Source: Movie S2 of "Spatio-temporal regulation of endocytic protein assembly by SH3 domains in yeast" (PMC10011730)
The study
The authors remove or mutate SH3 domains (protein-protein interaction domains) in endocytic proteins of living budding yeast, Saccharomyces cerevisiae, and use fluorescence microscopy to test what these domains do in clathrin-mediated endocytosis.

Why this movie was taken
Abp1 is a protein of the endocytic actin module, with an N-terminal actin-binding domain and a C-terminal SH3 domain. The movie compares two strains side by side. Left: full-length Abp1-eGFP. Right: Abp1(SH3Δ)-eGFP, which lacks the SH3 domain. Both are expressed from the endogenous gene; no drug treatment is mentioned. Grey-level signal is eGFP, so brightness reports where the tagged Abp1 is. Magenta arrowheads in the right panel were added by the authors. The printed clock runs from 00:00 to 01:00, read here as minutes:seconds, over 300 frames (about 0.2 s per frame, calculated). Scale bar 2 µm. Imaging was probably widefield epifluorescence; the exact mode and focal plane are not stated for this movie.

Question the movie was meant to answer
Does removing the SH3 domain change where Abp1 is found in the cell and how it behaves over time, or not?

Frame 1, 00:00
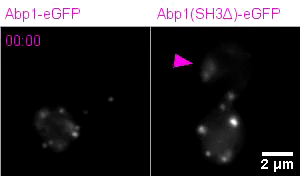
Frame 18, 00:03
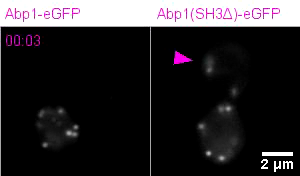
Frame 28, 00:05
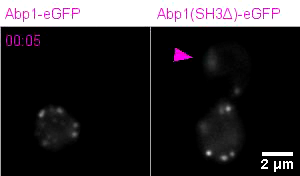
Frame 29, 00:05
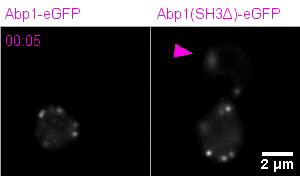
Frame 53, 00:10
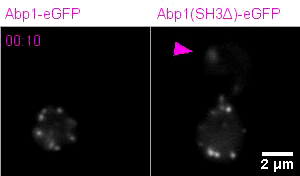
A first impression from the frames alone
A minority of Abp1(SH3Δ) structures persist for about 40-60 s while neighbouring patches turn over normally. Seen: the mother mass is present throughout, the shoulder structure can be followed from 00:10 to about 00:58, and the bud tip stays occupied from about 00:22 to the end. Ordinary mutant patches nearby clear in seconds, and no wild-type patch seems comparably long-lived. Inference: the defect is selective rather than global, so some sites may have a threshold for clearance (density, crowding, missing Ark1/Prk1 or Srv2/CAP recruitment). The reporter is itself the mutant protein, so persistence could mean retained Abp1 rather than retained actin.

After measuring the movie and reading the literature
Long-lasting Abp1 spots: slow clearance and crowding
In one yeast cell whose Abp1 lacks its SH3 domain, a few places stay bright for 30-60 seconds, but two of the three places visibly contain more than one spot and the long occupancy is no more than chance overlap of slowly clearing patches would give, so a special class of uncleared sites is not shown.

Tests that would settle this cannot be run here: many cells, a second marker on the same structures, z-stacks and bleaching recovery. The test for exchange inside long-lived structures that could be run came out mostly negative. Everything below concerns one wild-type and one mutant cell.

Abp1 gathers on the actin coat of yeast endocytic sites and normally leaves within about 17 s. The first reader proposed that, without the SH3 domain, a few structures persist 40-60 s while their neighbours behave normally.

A long tail is seen. Under identical tracking, 5 of 83 tracks in the mutant bud exceed 25 s, against 0 of 77 in wild type and 0 of 24 in the mutant mother. Survival past 20 s among bright tracks is about 0.30 against 0.06. Against this, rank tests on whole distributions are not significant (p=0.56 and 0.17), and linking breaks tracks.

Two of the three named structures visibly contain more than one spot. The bud tip begins as two spots, gains another, becomes two-lobed, and ends as one. The shoulder brightens, elongates and splits, fades at frame 195, and a sharp spot follows about 0.8 um away; continuity is not established. The mother mass is diffuse and drifts. But of the five longest tracks only three have two brightness peaks; a shoulder and a tip track have one. Replacement of patches within a cluster is therefore not shown.

The contrast with neighbours fails: mutant patches without arrowheads also last 22-28 s. Nor is long occupancy special. Randomising where the same tracks fall around the bud gives a longest lit place of 50.2 s by chance, against 53.6 s observed (p=0.49). At a 2-pixel radius the longest occupancy is 50.4 s in wild type and 49.6 s in mutant, although stretches over 30 s are commoner in mutant.

The simplest account is slowed clearance of many patches plus overlap or clustering, about 70% likely (inference). The paper shows slower median decay of Abp1, Sac6 and Cap1, describes clusters, and proposes blocked vesicle trafficking with loss of Ark1, Prk1 and Inp52 recruitment. abp1Δ gives the same phenotype for three other proteins, so slow clearance is not generally a reporter effect; these structures themselves are untested. Related clumping and prolonged lifetimes are known.

What remains new is a one-cell tail count. A separate class that fails to clear is possible, not shown; its threshold and cause are untested. No other available movie shows Abp1 (0 of 3), and Movie S3 is ambiguous.

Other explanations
(1) Separate class of sites that fail to clear (the finding). For: 5 of 83 vs 0 of 77; 2 of 5 long tracks have a single flux peak; two lifetime components barely preferred in bud (BIC 106.0 vs 107.7), one in WT (116.2 vs 120.9). Against: other long tracks include merged or two-peak objects; occupancy fits chance. About 15%.
(2) No change in clearance at all, only crowding and linking differences in one cell. For: rank tests p=0.56 and 0.17. Against: survival tail here and the paper's median curves. About 10%.
(3) Focus, drift or display artefact. For: mother mass diffuse and probably out of focus. Against: sharp neighbours in the same frames turn over. About 5%.
(4) Retained mutant Abp1 rather than actin (can accompany the others). Against in general: Sac6 and Cap1 slow too, and abp1Δ gives the same Sac6, Vrp1, Rvs167 phenotype. Untested for these structures.

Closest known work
Nearest: PMC10011730 (source, opened). Same movie and strain; reports clusters and slowed clearance. What is left as new is only a one-cell tail count (5 of 83 vs 0 of 77) and the absence of evidence for a separate class.
PMC4775215 (passages opened): failure of Ark1/Prk1 phosphorylation of Pan1 produces actin clumps and vesicle association, with small aggregates 3 min after kinase inhibition. Same kind of clustering; different mutation and time scale.
PMC5014199 (passages opened): losing several disassembly factors prolongs Arc15 and cofilin patches (cofilin 58.2 ± 31.3 s in the quadruple mutant), individual lifetimes plotted. Same broad prolongation; different genes and marker.
Cope 1999, Sekiya-Kawasaki 2003, Toret 2008: cited by the source, not opened.

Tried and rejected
Tracker thresholds 4, 8, 14: >25 s in WT 0, 0, 0; bud 6, 5, 5; mother 1, 0, 0. Rank tests: not significant; mixture fit: inconclusive. Size-lifetime link: present in WT too (rho 0.43; bud 0.28; mother 0.53), so not a mutant threshold. Flux-peak and neighbour-spot tests for exchange: mostly negative, so my earlier claim that patches are replaced within clusters was dropped. Occupancy and angle-shuffle: no excess over chance; only bright tracks are shuffled, around a fixed centre, so the test is weak and cannot exclude modest clustering. Movie S3: ambiguous. Literature searches: no separate long-lived Abp1(SH3Δ) class found in open titles and abstracts.

